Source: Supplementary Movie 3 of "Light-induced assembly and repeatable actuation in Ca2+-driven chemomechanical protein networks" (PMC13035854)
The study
The authors purify Tcb2, a Ca2+-binding protein from the ciliate Tetrahymena thermophila, made in E. coli, and mix it with Ca2+ held by the light-sensitive chelator DMNP-EDTA. Patterned 365 nm light breaks the chelator and frees Ca2+. They test how the protein responds over space and time. No cells are filmed.

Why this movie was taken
It is a compilation opening with a title card. The text cites Part 3 for Tcb2 solution containing liposomes, lipid particles or polystyrene beads under patterned light (continuous or pulsed); which clips appear, and in what order, is unsure. The last section is labelled rhodamine-2 in the Tcb2-DMNP-Ca2+ system: a single grey panel in which rhodamine-2, a Ca2+-sensitive dye, reports Ca2+. Its clock reads 100 s at the end; scale bar 50 µm. The usual lit area is a circle 75 µm across, but this is not stated for this clip. Other sections may have different clocks and scales.

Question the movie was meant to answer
Do added particles move when part of the solution is lit, and if so how; and where and when does the Ca2+ dye signal change around the lit area?

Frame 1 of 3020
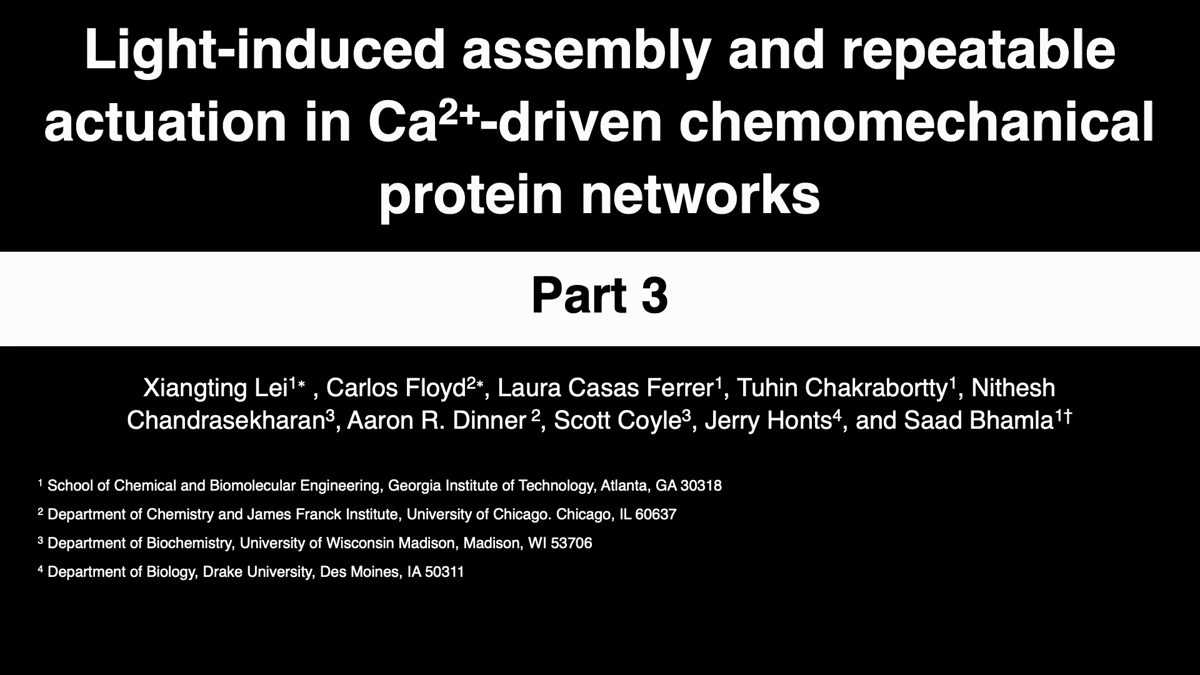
The system is a cell-free protein solution built around Tcb2, a Ca2+-binding protein that in Tetrahymena belongs to the cell cortex. From other work, Tcb2 carries EF-hand domains that change shape when they bind Ca2+, and ciliates use Ca2+-binding proteins in fast contractions that need no ATP-driven motor. Here DMNP-EDTA holds Ca2+ tightly until 365 nm light cleaves it and its affinity collapses. Freed Ca2+ can then bind Tcb2, which the authors' title says assembles into a network that can be actuated repeatedly. Outside the light, intact chelator and unbound Tcb2 should recapture Ca2+ as it diffuses away, so the response should stay local and could relax between pulses.

The experiment asks whether this chemistry does mechanical work on passive cargo. Liposomes, lipid particles or beads cannot respond to Ca2+ as Tcb2 does, so directed motion would point to network pulling, trapping or fluid flow, while random jitter would be only Brownian. Rhodamine-2 will report where Ca2+ rises, though protein binding and chelator could both lower the free Ca2+ it senses.

The solution itself is not yet visible: this frame is only the title card, so it shows nothing about Tcb2's assembly, the particles or Ca2+.

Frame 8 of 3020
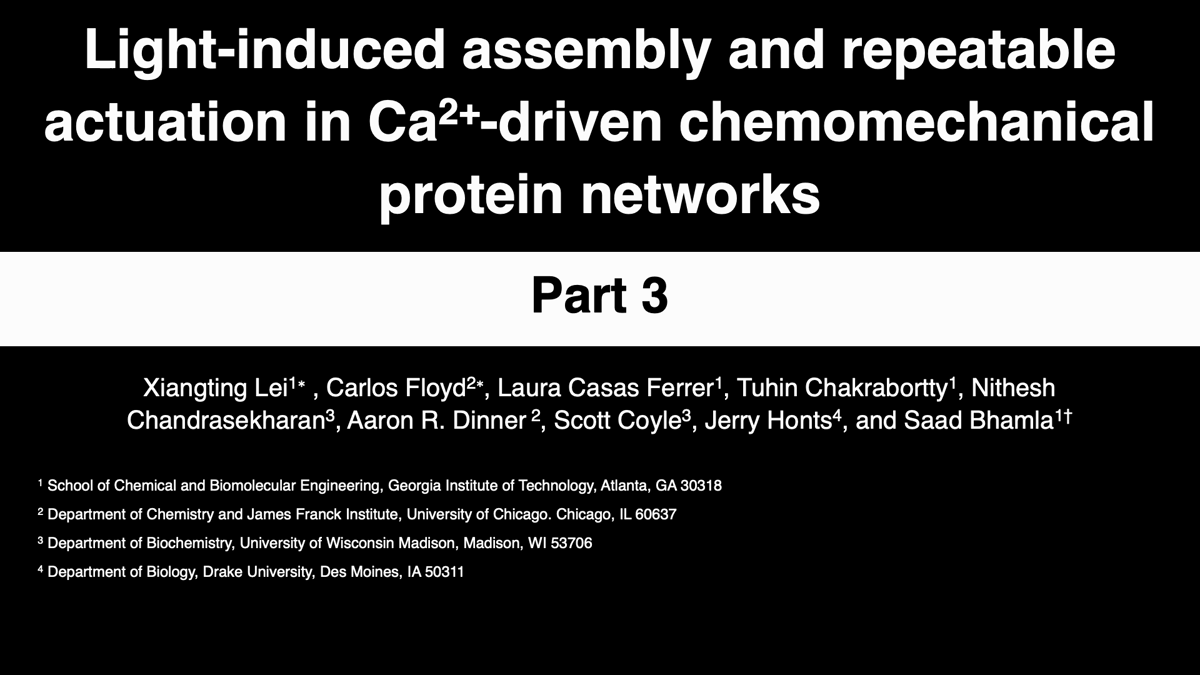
The Tcb2 solution is still not on view: the title card is unchanged, so this interval shows nothing about Ca2+ release, Tcb2 assembly or particle motion. No experimental time has passed either, because no section clock has started, and the first protein or particle frames will have to serve as the unlit baseline.

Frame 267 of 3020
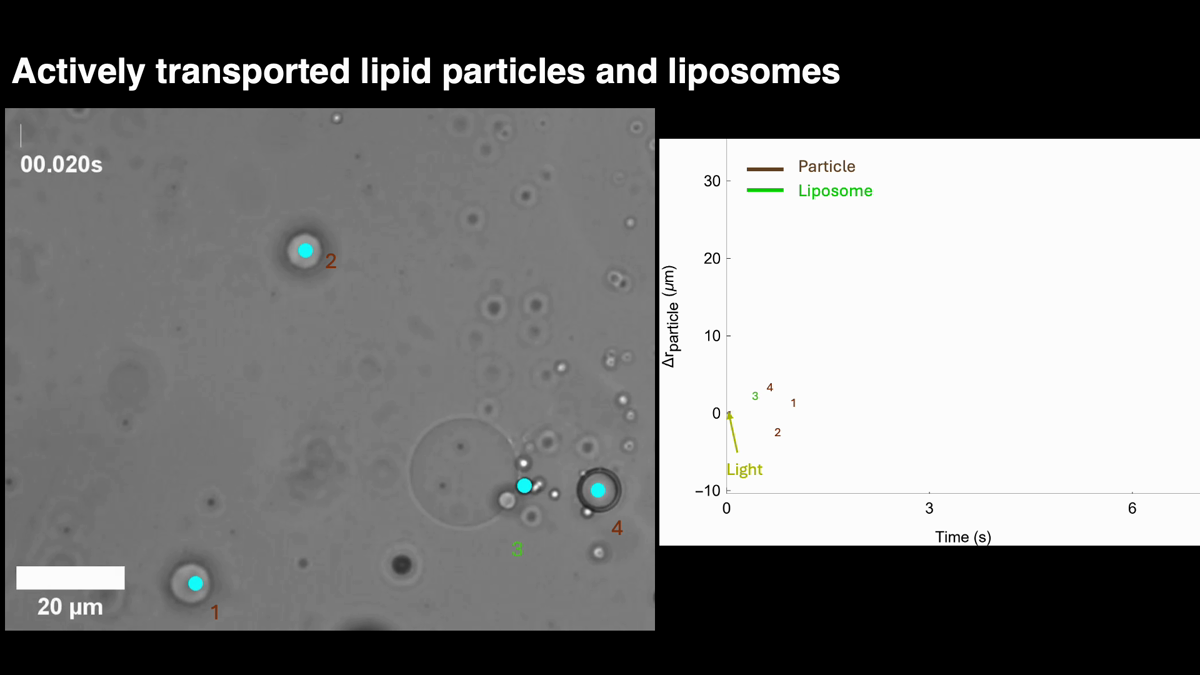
The Tcb2 solution is essentially at its starting point: the clock reads 0.020 s and the plot marks light at about time zero. If the light is already on, DMNP-EDTA has probably begun releasing Ca2+, since its photolysis takes milliseconds or less in other work, but no protein network is visible yet and the tracked cargo has no measurable displacement.

The cargo differs in structure. Liposome 3 appears to be the thin-walled vesicle about 20 µm across, its faint outline fitting a membrane around fluid optically similar to the bath; its tracking mark sits at the rim, among small attached or neighbouring particles. Lipid particles 1, 2 and 4 are compact, about 6–8 µm wide, and refract more strongly.

In water, Brownian motion should move such particles only about 1 µm in 6 s, so rapid, coordinated shifts of many micrometres would need pulling or flow. "Actively transported" is the authors' label, not yet something seen here, and the lit area is not outlined.

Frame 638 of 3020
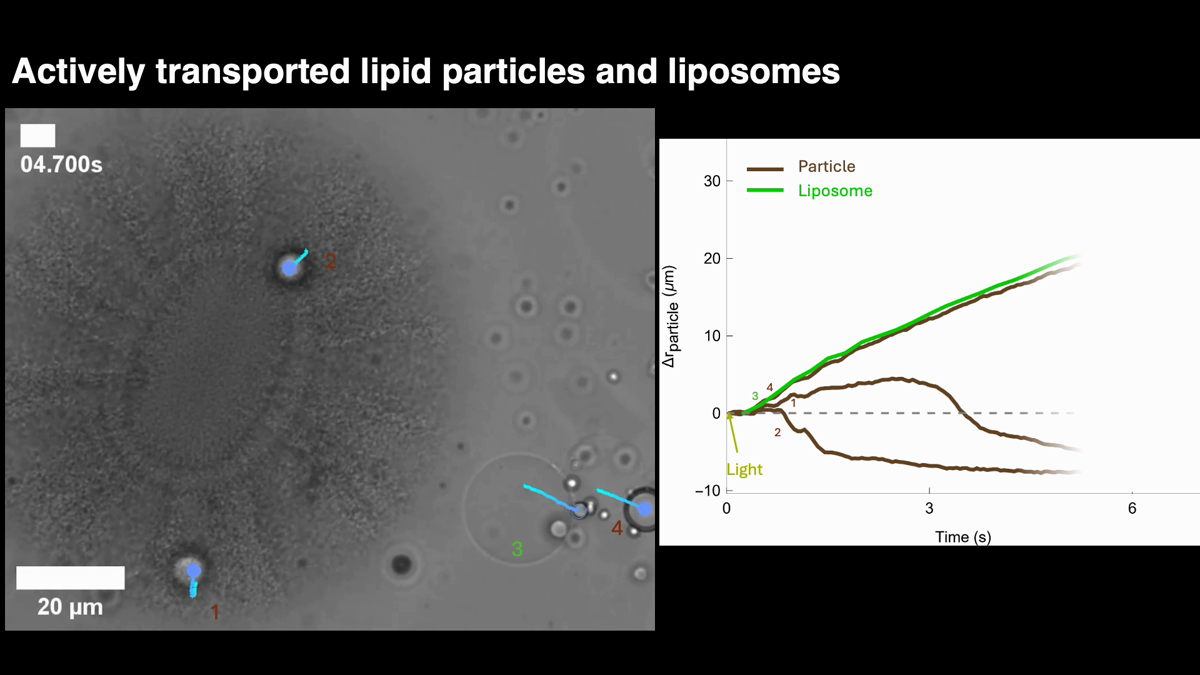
Tcb2 has assembled a granular network that both pulls and pushes cargo, apparently fuelled by released Ca2+. A patch is first visible at 0.34 s and fills an oval by 0.5 s, then spreads beyond this inner, finer-textured zone, probably the lit area. The short delay fits the known need to load enough Tcb2 with Ca2+ before it assembles (PMC12661445). The front slows as it advances, from over 10 µm/s in the first second to about 6 µm/s, fitting Ca2+ diffusing outward and being captured by Tcb2, though Ca2+ itself is unseen here.

Cargo direction depends on contact with the network. Particle 2 jerks inward as the front reaches it near 0.8 s, then slows, suggesting attachment to a contracting network that stiffens. Particle 1 first drifts outward, then reverses around 2.5–3 s as the front arrives. Liposome 3 and particle 4 start outward almost as soon as the patch appears, while its edge is still over 20 µm away. So fluid displaced by the network probably carries them, and the vesicle stays intact.

These opposite, directed paths argue against Brownian motion or stage drift. Plotted distances are nearly twice those the scale bar gives, so absolute speeds, and my earlier particle sizes, are uncertain.

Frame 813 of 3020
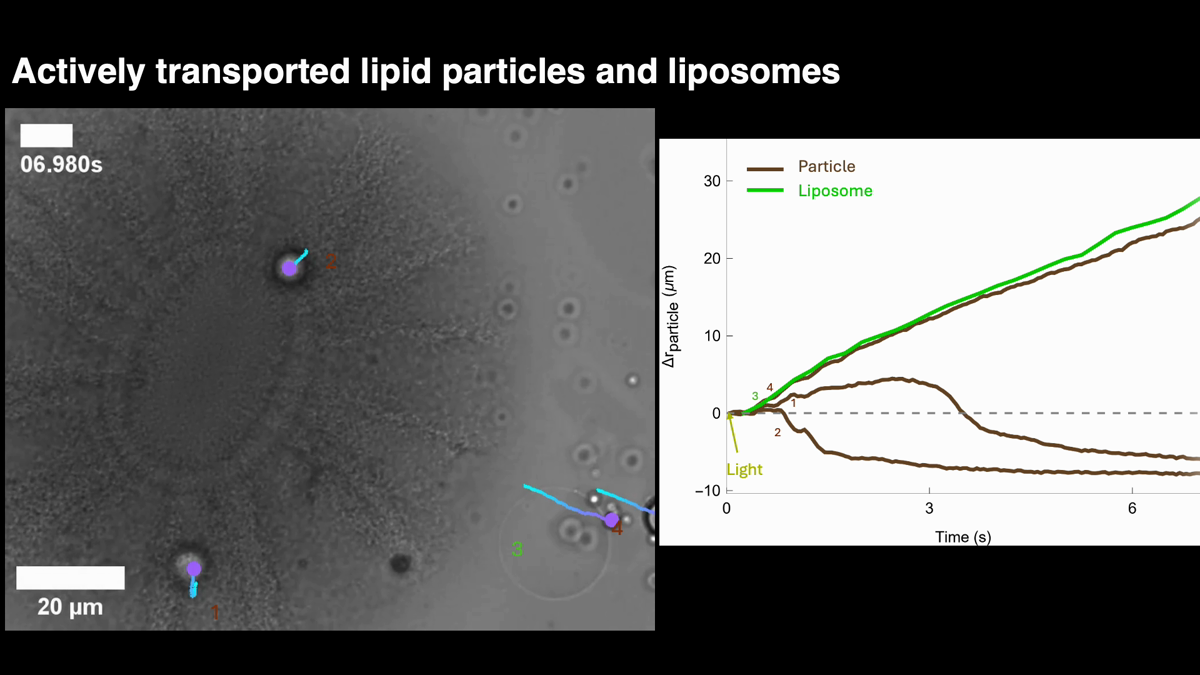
The Tcb2 network keeps growing at its rim while its older interior settles, so assembly and pulling are now concentrated near the front. By the scale bar the front gains roughly 11 µm in 2.3 s, consistent with Ca2+ still reaching unassembled Tcb2. Behind it, the mesh gathers into radial strands, probably because contraction aligns it, though uneven growth could do the same.

Particle 2, deep inside, hardly moves, and particle 1's inward drift levels off, as expected if the surrounding network has stiffened or its forces balance. Several small untracked particles shift inward as the front nears them, supporting capture and pulling at the edge. A larger dark particle stays put as the front passes, so contact is not always enough; it may be stuck to the glass.

Liposome 3, intact, speeds up as the front closes on it: its centre travels about 9 µm, reaching 4–6 µm/s from about 2.5 µm/s before. Its path bends, and it swings around the small particles at its rim, one of which carries the tracking mark. The mark moves only about 6 µm, so the plotted trace misses this turning. Fluid squeezed ahead of the front probably rolls the vesicle aside, but a gentle push from unseen network is possible. No inward reversal has occurred.

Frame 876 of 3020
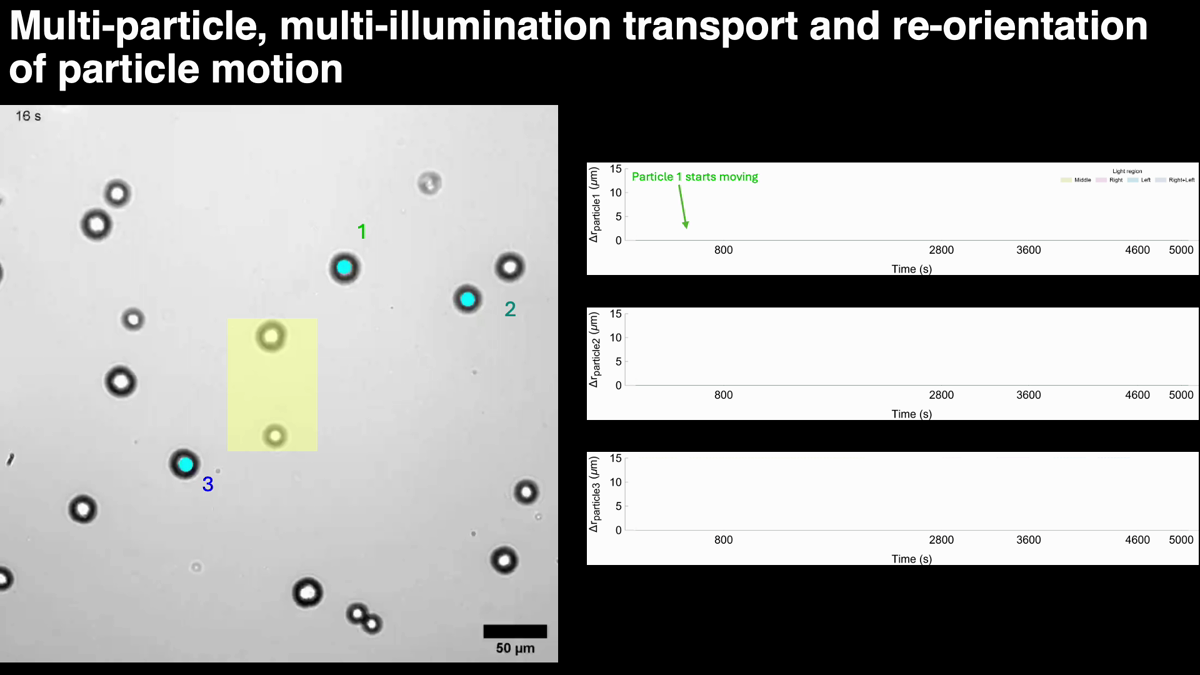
The Tcb2 solution in this new experiment shows no visible network at 16 s, although the marked middle region, about 70 by 105 µm, indicates where light is delivered. In the liposome section, a network appeared within a second. Light here may be weaker or pulsed, so that freed Ca2+ is recaptured before enough Tcb2 assembles, or a sparse network may be invisible at this magnification. The earlier section ended at about 7 s with liposome 3 still moving outward.

The cargo is now round, strongly refracting particles roughly 20 µm across, probably polystyrene beads. Tracked particles 1 and 3 lie tens of micrometres outside the region and particle 2 over 100 µm away, so moving them would require the network, or flow it drives, to reach beyond the light.

No displacement is plotted yet; an annotation places particle 1's start near 470 s. Over 5,000 s, free Brownian wandering could also reach 10 µm or more, so the stronger test is whether motion turns when the light moves left or right.

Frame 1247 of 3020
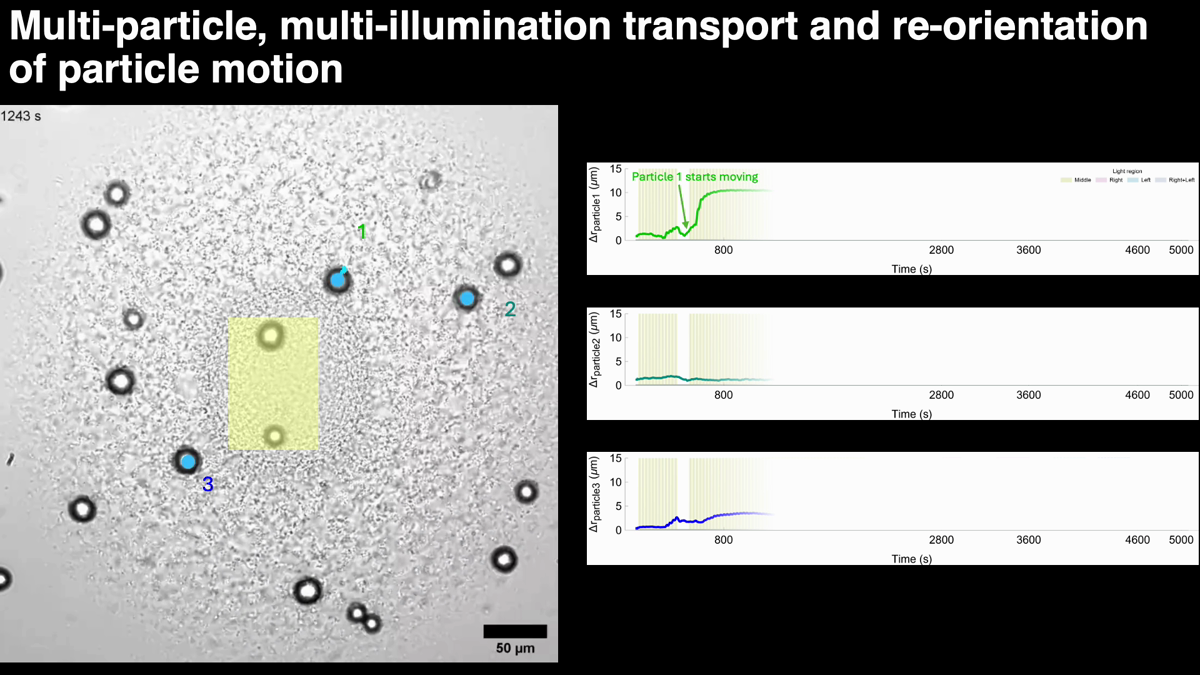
Pulsed light drives Tcb2 into a network that at first lives only as long as each pulse's Ca2+. A faint mesh appears at 39 s, has gone by 59 s, returns at 99 s and has gone again by 118 s, so intact chelator recaptures the Ca2+ between pulses. With further pulses the mesh outlasts the intervals and widens to about 260 µm by 352 s. When pulses stop near 400 s it is faint at 412 s and essentially dissolved by 490 s. Other work also finds that brief release gives transient Tcb2 networks and longer release sustained ones (PMC12661445). Beads 1 and 3, which had shifted 2–3 µm, slip back slightly in this gap, hinting at relaxation.

When pulses resume, assembly outpaces recapture. The mesh coarsens and fills nearly the whole 440 µm field by 1,243 s, far beyond the lit region. Bead 1 ends about 10 µm from its start, toward the lit centre, mostly through one move between 490 and 690 s, then stops; bead 3 creeps inward 3–4 µm. This speed and direction argue against Brownian wandering.

Beads within the lit region barely move, and bead 2 stays put even after being engulfed. Pulling is therefore uneven, perhaps because it weakens with distance or because some beads stick to the glass.

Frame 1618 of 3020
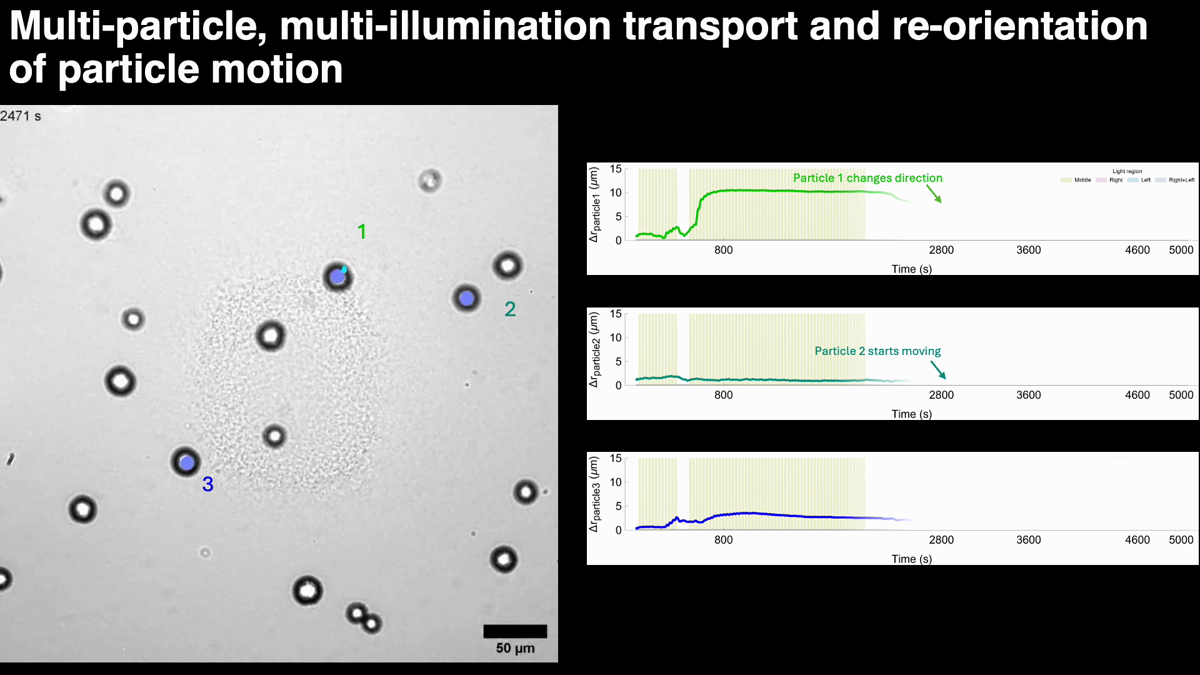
Tcb2 disassembles from the outside in once the Ca2+ supply stops. While pulses continue the network fills the last corners of the field and its texture strengthens, yet beads hardly move, so its tension seems balanced; its true edge now lies out of view. The last visible light pulse falls near 2,170 s, yet a coarse mesh still fills most of the field at 2,253 s. The field's edges then clear, unevenly, and by 2,471 s only a patch about 150 by 190 µm remains around the formerly lit region. Outer mesh probably goes first because fresh chelator lies close by, whereas the centre, with the most cleaved chelator, holds Ca2+ longest. This supports dissolution as the cause of the fading in the earlier gap.

Bead 1 slips back about 2 µm as the mesh dissolves, probably through elastic recoil or fluid return, but keeps most of its displacement. Bead 3 had already been creeping back by about 1 µm under pulses, and bead 2 barely moves. The annotated turn of bead 1 and start of bead 2, near 2,800 s, lie ahead.

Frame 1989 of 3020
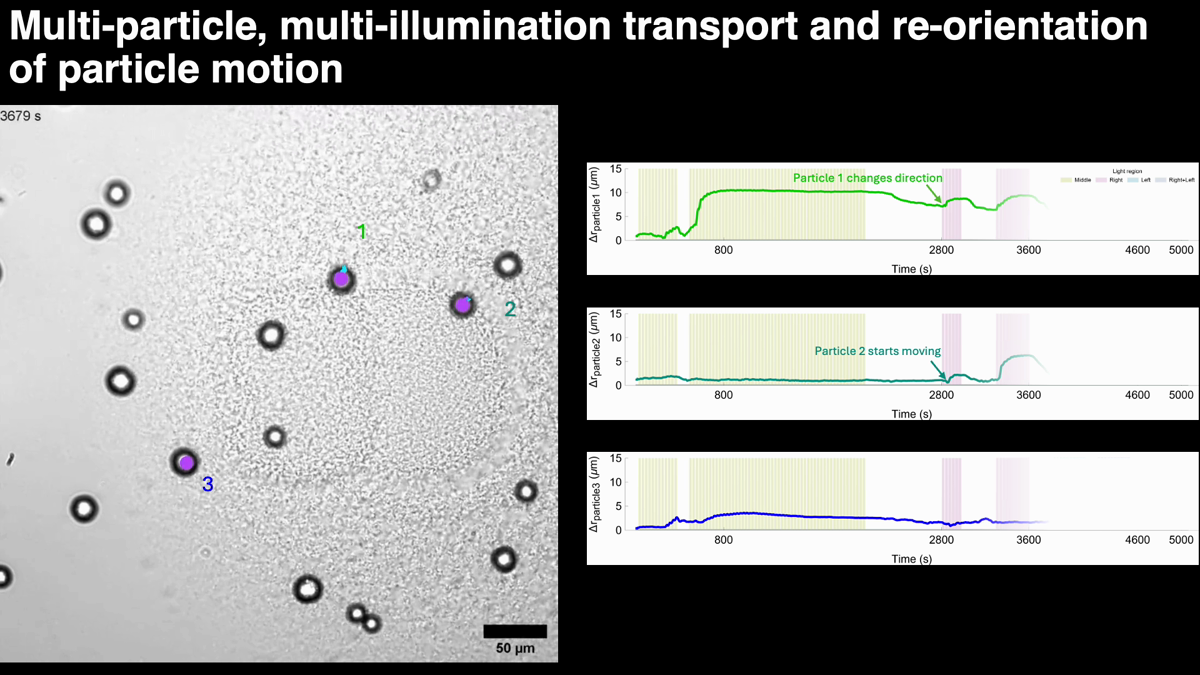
Moving the light to the right rebuilds the Tcb2 network around the new site and redirects its pull. The first pulse block, from about 2,800 s, forms mesh there beside the old middle patch. By 3,283 s the new mesh has dissolved while a faint middle patch remains, supporting the idea that a longer light history leaves less intact chelator to recapture Ca2+. The second block, from about 3,300 s, builds mesh somewhat faster, perhaps because earlier pulses had used up chelator. After 180 s its density at the lit side is about the same as in the first block, so its wider final spread probably reflects its longer, more closely pulsed run.

Beads 1 and 2 now respond about equally, each moving toward the new lit region: about 4–5 µm and 3–4 µm in the first block, then 5–6 µm each in the second, mostly within the first 100–150 s. Bead 1, earlier drawn toward the middle, therefore turns rightward. Between blocks bead 1 slips back almost completely and bead 2 about halfway, while distant bead 3 shows no clear response. The reversibility suggests elastic pulling and partial recoil. Bead 2's earlier stillness therefore reflected distance or local force balance more than permanent sticking to the glass.

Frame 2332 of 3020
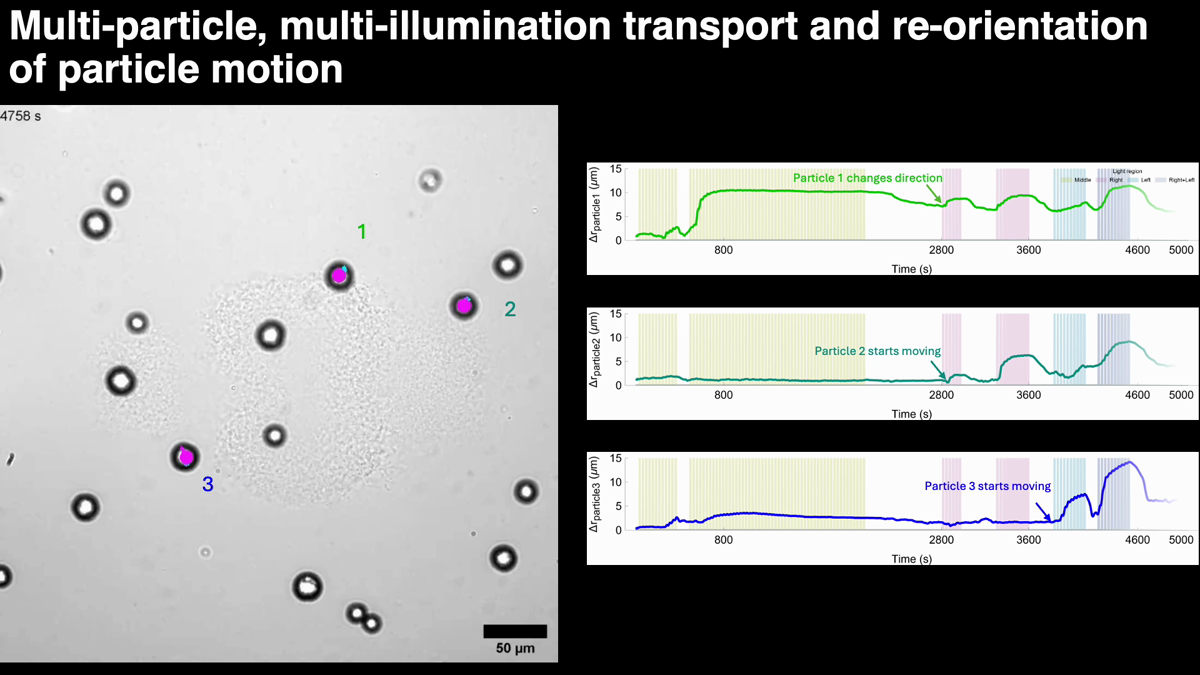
Tcb2 can be made to pull from a new site and then from two sites at once, and each time it lets go as the network dissolves. After the right-side network clears, left pulses from about 3,830 s build mesh on that side. Bead 3, idle during right illumination, now moves about 6 µm, mainly toward the new mesh. Its response therefore depends mostly on where the network assembles.

Paired right and left pulses, from about 4,250 s, yield a nearly field-wide network and the largest pull so far. Bead 3 reaches about 14 µm from its start, while beads 1 and 2 shift inward together, probably because the two networks merge and transmit tension. Clear gaps near bead 3 may be tears or depleted zones between contracting domains.

Mesh persists roughly 100 s after the pulses end but is mostly gone by 4,758 s. All three beads slip back, bead 3 by about 8 µm, favouring recoil or return flow over lasting attachment. Remnants survive best at formerly lit sites, as expected where chelator is depleted.

